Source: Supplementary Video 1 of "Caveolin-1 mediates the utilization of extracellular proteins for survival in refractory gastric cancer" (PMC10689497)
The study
The authors compare human gastric cancer cell lines of the "SEM" type (stem-like/EMT/mesenchymal, chemoresistant) with other gastric cancer lines, and test what the membrane protein caveolin-1 (CAV1), a main component of caveolae, does in them. They use knockdown, overexpression, uptake assays, organoids and mouse xenografts.

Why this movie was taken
It is part of the description of where CAV1 is in living cells. SEM-type gastric cancer cells overexpressing CAV1 were filmed live. The red signal is most likely mCherry-tagged CAV1, and the line most likely HS746T, as in the paper's other live images; the text does not state either for this movie. Single panel, one colour on black, no drug treatment mentioned. The grey-blue strip at the left edge, with a red block in the first frame, is not part of the cells and is not explained. 100 frames; no clock or scale bar is visible in the frames supplied, and the time interval and scale are not given.

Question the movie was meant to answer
How is CAV1 distributed in a living cell, and does its distribution change over time?

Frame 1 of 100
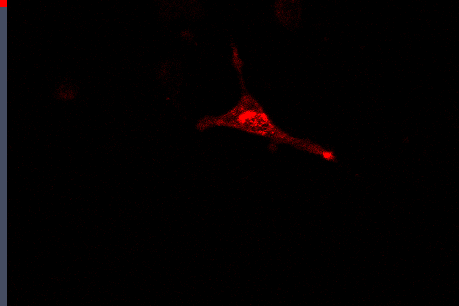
This is a living gastric cancer cell of the stem-like, mesenchymal type, overexpressing CAV1, and its three long processes drawn out from a small body fit that mesenchymal character. CAV1 is a hairpin protein embedded in the inner leaflet of membranes. In other cells it is made at the ER, oligomerises and gathers cholesterol through the Golgi, then reaches the plasma membrane, where cavins help it build caveolae. These flask-shaped pits buffer membrane tension, organise signalling and can be internalised, so CAV1 can occupy both surface and internal membranes. The movie asks how it is shared between them, and whether that changes.

At the start, the CAV1 signal, probably mCherry-tagged, is strongly uneven. The largest pool is a dense patch in the cell body, beside a mottled region that probably lies over the nucleus. It may be Golgi-side membrane, but in COS-7 cells overexpressed CAV1-mCherry is also partly perinuclear, and it is known to be sent to endolysosomes for degradation (PMC5144149), so overexpression may create or enlarge this pool. No organelle marker decides this. A second pool is packed into the tip of one process, while the other two tips carry only weak signal. In many migrating cells CAV1 gathers at the rear, so this tip may be a trailing end, though locally folded or thicker membrane could also concentrate signal. One frame cannot show direction. Neighbouring cells are barely visible, probably expressing little tagged CAV1 or lying out of focus.

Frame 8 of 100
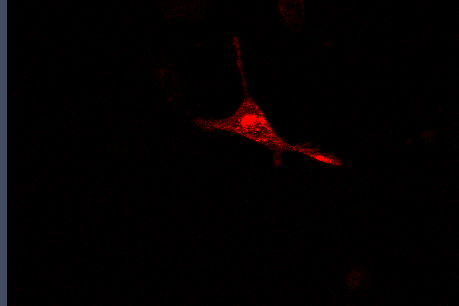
The cell stays anchored while it remodels its processes, and its CAV1 pools change shape with them. Weakly labelled membrane now extends past the CAV1-rich patch that filled one process tip, so the pool sits behind the advancing end. That weakens my idea of a trailing tip: this end is protruding, probably by actin-driven growth. The shaft behind it thins, and the patch stretches into a streak along the process, with a frayed edge beside it that could be small ruffles or retraction fibres. The patch may be membrane-bound CAV1 drawn out with the process, or vesicles spreading along it; focus and thickness could contribute.

The opposite process reaches slightly outward, the thin one lengthens, and a short side branch grows steadily from the body. The dense patch persists. The mottled region beside it keeps its bright puncta while a darker centre begins to show, probably the nucleus with CAV1-bearing membranes around and over it, so nothing here indicates loss or dispersal of internal CAV1. Net transfer between the pools is not shown.

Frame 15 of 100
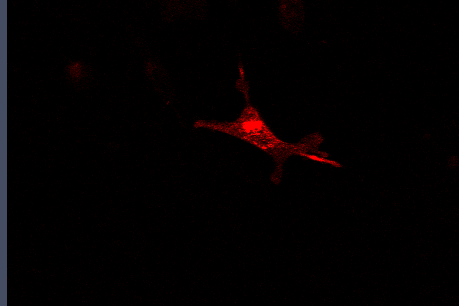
The cell is shifting its protrusive activity to new sites, and those sites carry little CAV1. The frayed edge beside the CAV1-rich streak swells steadily into a broad lobe, and the side branch lengthens behind a rounded tip; both are probably pushed out by actin.

Meanwhile the CAV1-rich process narrows to a tapered strand without advancing. This corrects my reading of it as a protruding end: it now looks more like a tail under tension. The thin process on the opposite side of the body gives a parallel case. It holds its length at first, then swells midway, and its tip fades back as CAV1 signal brightens in the segment beyond the swelling. CAV1 enrichment at retracting ends is known from other migrating cells. Here, membrane folding or compaction as processes narrow could produce it without new delivery.

The pool beside the nucleus persists, so nothing suggests it emptied to supply these sites.

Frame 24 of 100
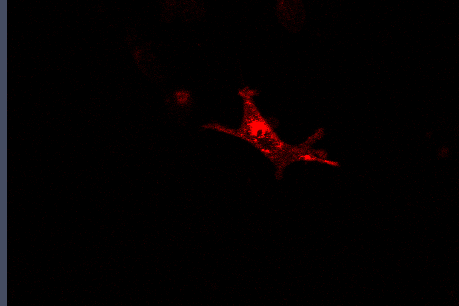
The cell is now drawing in most of its processes, and its two CAV1-rich ends behave differently. On the thin process, the bright segment beyond the swelling shortens and fades, leaving a faint strand that is probably a retraction fibre. The swelling becomes a ruffled cap as the neck behind it shortens and fills with cytoplasm. CAV1 enrichment there was therefore transient, which weakens the parallel I drew with the tail-like process.

In that process the streak breaks up into a compact CAV1 spot nearer the body and a dimmer strand beyond, while the tip barely retreats. Membrane may be bunching there, or CAV1-bearing carriers moving inward; the movie cannot separate these. The recent broad lobe first lengthens as it narrows into a finger, then draws back to its starting reach, and the side branch shortens slightly, so both look exploratory. A weakly labelled bulge appears on the body's flank late on.

The perinuclear pool persists but becomes more irregular, beside a clearer dark oval, probably the nucleus coming into focus.

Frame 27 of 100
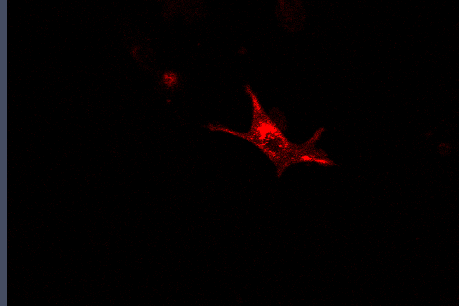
The cell body is being pulled away from its thin process and toward the opposite end, probably by actomyosin contraction against adhesions that still hold. The perinuclear CAV1 pool and dark nuclear oval shift together, while the thin process stays roughly in place at its tip. Its ruffled cap collapses first, then its neck narrows into a tapered strand in which CAV1 brightens. So this process did not simply keep retracting, as my last note implied; it now looks stretched like a tail. CAV1 has again become stronger where a process narrows, favouring membrane compaction, though local recruitment under changing tension remains possible.

In the CAV1-rich process, the outer strand brightens and gathers closer to the spot, leaving a weakly labelled tip. The flank bulge swells steadily into a smooth, dim dome, perhaps a bleb or a thin lamella; its weak signal again shows new protrusion forming with little CAV1. The bright clumps on the nucleus's far side break into finer puncta, while the main pool persists.

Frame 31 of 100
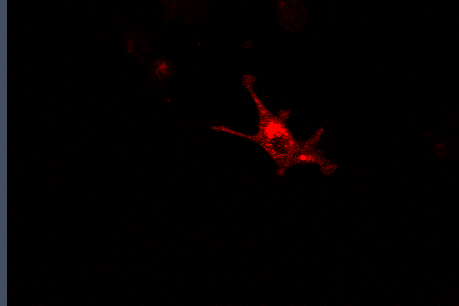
The cell is protruding again at two ends at once, and CAV1 stays low in the new membrane. Blunt, weakly labelled lobes, probably actin-driven lamellae, open at the tapered process nearest the perinuclear pool and at the CAV1-rich process. The tapered process advances steadily while its shaft thins behind the lobe; the CAV1-rich end widens into a lobe but gains almost no reach. The pointed corner of the body only becomes blunter and does not advance.

In the CAV1-rich process, the outer strand shortens quickly toward the inner spot as the tip begins to broaden, then the remaining streak condenses further while the lobe enlarges. This end is active again, so my tail reading was too fixed. CAV1-bearing membrane may be moving inward, or the strand may be unfolding and thinning as the tip spreads; flattening caveolae could supply membrane, but that is a guess.

The flank dome shrinks to a brighter stub, fitting folding or thickening of a thin protrusion. The body drifts further from the slender process opposite the CAV1-rich end, carrying its perinuclear pool, which persists.

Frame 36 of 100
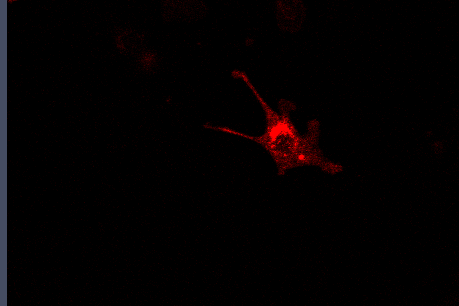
The cell is spreading on the side of its CAV1-rich process while its two long opposite processes also extend, so body movement and protrusion are proceeding together. The finger beside that process broadens at its base, and the space between them fills with a weakly labelled sheet, probably an actin-driven lamella. The flank stub swells again into a dim lobe, which suits repeated ruffling better than a single bleb.

The CAV1 streak rounds into a compact spot that stays almost fixed while the nucleus and perinuclear pool move toward it. This weakens my suggestion of inward transport: the body is at least partly catching up with the spot. Clustered endosomes or folded membrane near an adhesion could explain it.

The tapered process lengthens, its shaft thins and its tip bends. The slender process gains a faint extension beyond its CAV1-bright segment, so it is not just a passive tail, as I had suggested. The perinuclear pool now curves around the clearer nuclear oval, perhaps reshaped as the body moves, or through a focus change.

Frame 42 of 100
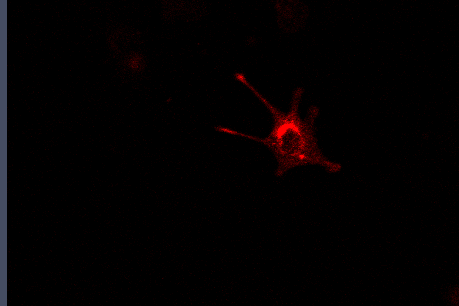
The cell is drawing in the outer ends of its two long processes, and only one of them concentrates CAV1 as it does so. The tapered process loses its bent, weakly labelled lobe early on, and the end condenses into a compact bulb. Its peak CAV1 signal rises by about three quarters while the total at that end stays roughly level and its area shrinks by about a fifth, which is what folding or gathering of membrane already present would give; no net delivery is needed. The slender process then withdraws its faint extension, leaving the CAV1-bright segment as its end, but this segment brightens very little. The extension I described last time was therefore short-lived.

The flank lobe meanwhile narrows and lengthens into a finger, and the neighbouring finger thins and separates from the sheet beside it. Both stay weakly labelled. After a last small approach, the nucleus slides past the nearly stationary CAV1 spot at a constant distance, so body movement accounts for their closeness better than inward transport of the spot does. The perinuclear pool smooths into a crescent capping the nucleus on the side of the long processes, consistent with Golgi or endosomal membrane wrapped around it.

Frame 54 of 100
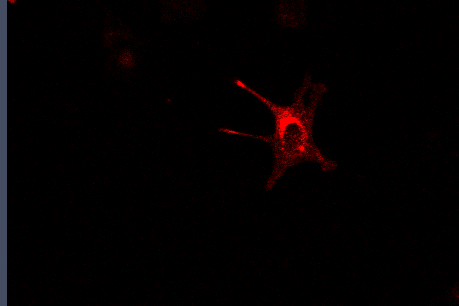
The cell is redirecting its protrusion to the sides between its older processes, giving it a more multipolar shape that suits exploratory mesenchymal motility. The blunt corner of the body grows quickly into a long, weakly labelled process, then narrows. The two neighbouring fingers also reach out; one first flares and then thins, while the other lengthens steadily until their ends nearly meet. All three remain CAV1-poor, so new membrane still does not carry the dense pools.

The tapered process shortens as its tip draws in slightly and the body nears its base; its CAV1-rich bulb persists and brightens, fitting compaction or local retention. The slender process keeps its CAV1-bright end while its shaft fades.

The CAV1 spot now shifts with the nucleus and stays at its edge, so it is no longer the fixed mark I described. It may have joined the perinuclear endosomes, though fusion is not shown. The crescent thickens toward the tapered process, perhaps as its membranes are rearranged or refocused.

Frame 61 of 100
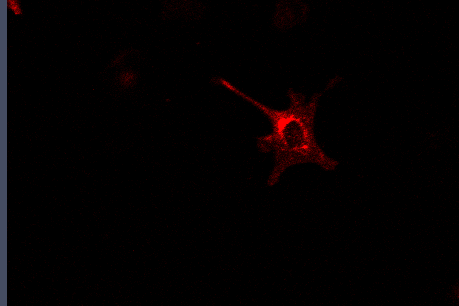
The cell releases its slender process and hauls it into the body, probably as adhesions at its tip let go and actomyosin contraction takes over. Retraction starts slowly, then speeds up. The CAV1-bright end travels in with the tip over a widening neck and becomes a clump in a ruffled bulge. That bulge then spreads into a weakly labelled lobe, leaving only a small brighter patch near its base. This sequence fits membrane and CAV1 folding together during withdrawal, then unfolding as protrusion restarts. Caveolae could buffer such tension swings, and some CAV1 may be internalised, but neither is shown.

The tapered process does the reverse: it lengthens, its CAV1 bulb draws out into a streak, and faint membrane advances ahead, so that bulb was not a fixed retention site. One of the two adjacent fingers quickly shortens to a stub, while the other thins to a thread, so that growth was also exploratory. The perinuclear crescent persists, densest toward the tapered process, without clear gain from the retracted end.

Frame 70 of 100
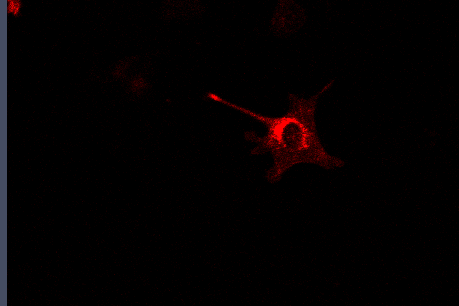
The cell swings its tapered process sideways about its base, toward the retracted end of the slender process, while lengthening it slightly. The tip therefore cannot be firmly anchored throughout. The faint membrane ahead of it disappears first, then the CAV1 streak condenses into a bright terminal bulb as the shaft thins and dims. CAV1-bearing membrane is probably gathering as the leading lobe folds back, though movement along the shaft could contribute.

The lobe left by the slender process loses its brighter basal patch and divides into two dim fingers, supporting unfolding over lasting CAV1 retention. The stub widens into a weakly labelled sheet beside the thinning thread. Of the two broad processes beyond the nucleus, one lengthens; the other shortens and rounds, with a CAV1 spot at its tip that appears and then spreads out.

The perinuclear crescent becomes a horseshoe open toward those processes, with the former CAV1 spot now at the end of one arm, so perinuclear membranes rearrange without visibly emptying.

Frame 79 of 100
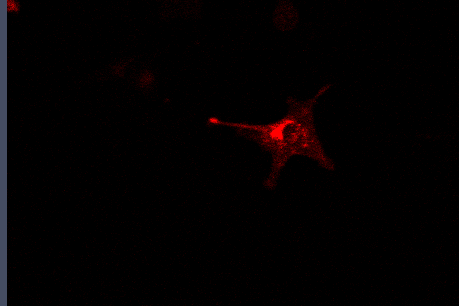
The cell is consolidating its outline, folding short-lived protrusions into fewer, longer processes while its perinuclear CAV1 membranes become more lopsided. The two dim fingers left by the slender process first merge into a weakly labelled sheet that reaches the neighbouring broad process. The sheet then withdraws into a web at the base of the tapered process, while that broad process narrows and lengthens. Probably actin-driven spreading gave way to local contraction, and the CAV1-poor sheet vanished without leaving a bright clump, so withdrawal does not always concentrate CAV1.

The tapered process keeps swinging the same way and shortens slightly, and its terminal CAV1 bulb stays compact, so that pool outlasts the movement.

The horseshoe loses its far arm, which breaks into scattered puncta that partly overlie the nuclear area, while the dense pool gathers beside the tapered process. Endosomes may be dispersing from a Golgi-side cluster, but a focus shift could also do this, since the nuclear oval blurs too.

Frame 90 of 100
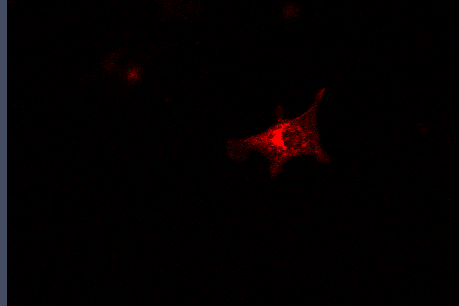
The cell releases its tapered process and pulls it in, repeating what the slender process did earlier. The process goes on swinging at nearly full length, then most of that length is lost in one rapid step, as expected if tip adhesions fail under actomyosin tension. Before the release, a weakly labelled lobe has already budded from the side of the shaft. As the CAV1 bulb recoils past it, this lobe lengthens into a finger beyond the bulb and is then drawn in, while a second CAV1-poor lobe opens on the other side of the shortened end and broadens in its place. The bulb dims over the same period, but total signal at this end does not fall while it fades, so spreading is likelier than loss. My last note made the bulb seem durable; it was another temporary concentration, probably of folded membrane. Caveolar flattening or uptake could also disperse it, but neither is resolved here.

A neighbouring blunt process first lengthens and thins, then shortens in a single step, and the next one draws back more gently; CAV1 brightens briefly at both tips. The body is left more compact with brighter surrounding cytoplasm, which returned membrane or greater thickness could explain.

The perinuclear pool persists, stretching along the nuclear edge that faces the retracted process with puncta around it. It remains the most stable CAV1 store, while the peripheral pools form and dissolve with cell shape.

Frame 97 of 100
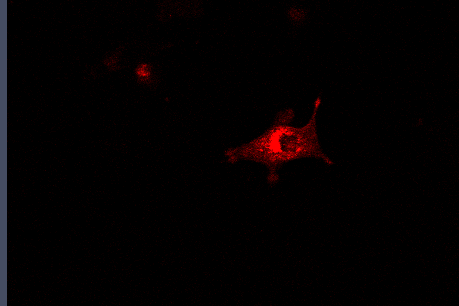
The cell is pulling several edges back while opening one new protrusion, and CAV1 again concentrates where membrane is withdrawn. The lobe left by the tapered process first reaches slightly outward, then narrows into a ruffled, clumpy end with brighter CAV1. So that lobe was also temporary, and folding of a thin sheet would explain the brightening. The long process beyond the nucleus shortens, its shaft thins and a compact CAV1 spot forms near its tip, while its neighbour tapers; both probably reflect actomyosin tension, though local CAV1 recruitment at the tip remains possible.

The blunt process between them and the ruffled end rounds up, then grows out again as a small bulb on a narrowing neck. On the opposite flank, a stub widens steadily into a CAV1-poor lobe, probably actin-driven.

The perinuclear pool tightens into a crescent around a clearer nuclear oval, with puncta on the far side, partly a focus effect perhaps. It does not visibly empty as these peripheral pools form.

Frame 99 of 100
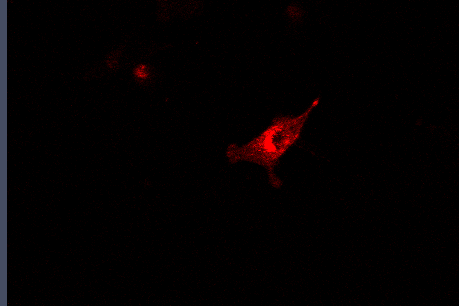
The cell releases the tapering neighbour of its long process and snaps that corner back toward the nucleus, probably as tip adhesions fail under actomyosin tension. Most of the recoil takes a single step, leaving faint strands along the old path. These are probably retraction fibres, and their weak signal suggests that some CAV1-bearing membrane stays behind. No large CAV1 clump forms at the withdrawn corner, so rapid withdrawal need not concentrate CAV1 as it did in the slender process.

The long process keeps its tip nearly in place, and its terminal CAV1 spot dims and then brightens again while the shaft swings into line with the body. The cell becomes more spindle-shaped, as if tension were now carried along this axis.

The ruffled end reopens into a rounded lobe without dimming: its total signal rises as it widens, so unfolding of membrane already there cannot be the whole story. Membrane pushed in from the recoiling body, or greater thickness, could add to it. The small bulb extends on its neck, and the opposite flank lobe merges into the body's edge. The perinuclear CAV1 crescent shifts with the narrowing nuclear oval and persists, still the steadiest pool.

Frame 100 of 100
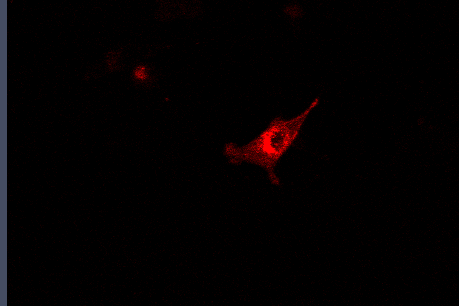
The cell keeps its spindle-like axis in this last step while its ends go on remodelling. The terminal CAV1 spot on the long process loosens into a dimmer streak along the outer shaft, although the tip barely moves and the total signal there changes little. CAV1-bearing membrane may be unfolding or being drawn out under tension, but this spot varied as much in the preceding steps, so a lasting dispersal is not shown. The lobe left by the tapered process spreads outward and again gains signal as it widens, though it stays weaker than the body, whereas the small bulb shortens and narrows into a blunt finger, so its extension was brief. The faint strands left by the recoiling corner are almost gone; any CAV1-bearing membrane there was thin and short-lived, or has dropped below detection.

The perinuclear crescent persists around a clearer nuclear oval. Across the movie, CAV1 therefore keeps a lasting internal pool, probably Golgi-side or endolysosomal, while peripheral concentrations form and disperse as processes fold, stretch and reopen. Exchange between these pools remains unshown.

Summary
CAV1 occupies internal and surface membranes, and this mesenchymal gastric cancer cell keeps changing shape around them. No clock is shown, so times are frame numbers. At frame 1 the tagged CAV1 is densest beside the probable nuclear region and at one process tip. That tip pool is a streak by frames 8–15 and a spot by frame 34, while the body shifts toward it. By frame 54 CAV1 is brightest at the ends of two long processes, while newer protrusions, probably actin-driven, carry little. The slender process retracts between frames 54 and 61 and the tapered one between frames 83 and 88, probably as adhesions fail under actomyosin tension; their bright ends then spread out. A last corner recoils in one step at frame 98, and by frame 100 the cell is spindle-like. The perinuclear pool, probably Golgi-side or endolysosomal, persists as patch, crescent and horseshoe. Peripheral pools form and dissolve with cell shape, probably through membrane folding and unfolding, although trafficking could contribute.

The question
CAV1 is strongly uneven: a dense perinuclear pool, weaker signal through the cell, and bright patches at some process ends. Its distribution does change. The tip pool of frame 1 is a streak by frame 15, different tips are bright at frame 54, the tapered tip is still bright at frame 79, and only a terminal streak on another process is left at frame 100. The perinuclear pool persists but changes shape and position around the nucleus. The movie therefore answers the question partly. It shows location and change clearly in one overexpressing cell, but not which organelles hold CAV1, whether the bright tips contain caveolae, or whether the pools exchange. The perinuclear pool is saturated throughout, so modest gain or loss there would not show; overall brightness also varies between frames with focus.

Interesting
First, CAV1 often brightens in narrowing or withdrawing ends and fades as they spread, but not always (frames 97–100). In the tapered tip, frames 36–42, peak signal rises by about three quarters while total signal stays level, which favours gathering of membrane already there; total then rises by about a quarter by frame 49, so some recruitment is possible. In A2780 cells, mCherry-CAV1 builds up at the rear when membrane tension falls, without loss elsewhere (PMC6863396). The pattern is fairly certain, the cause is not. A general membrane dye, cavin-1 and a tension sensor would separate the explanations.

Second, the perinuclear pool travels around the nucleus. It faces sideways to the body shift of frames 25–54, then swings by about 75 degrees between frames 43 and 97, much as the tapered process swings, and stays on that side after the process retracts. The pool may mark a Golgi–centrosome axis coupled to that process; in RPE1 cells local Cdc42 activation turns this axis (PMC8963884). The swing is clear, the coupling is a guess from one cell. Golgi, centrosome and nuclear markers in many tracked cells would test it.

Third, one CAV1 spot barely moves while the nucleus halves its distance to it (frames 25–37), then keeps a constant distance and moves with it (frames 43–61). It may be an adhesion-linked membrane site later joined to endosomes. Confidence is good for the movement, low for its identity; paxillin, cavin-1 and endosome markers, plus photoconvertible CAV1, would help.

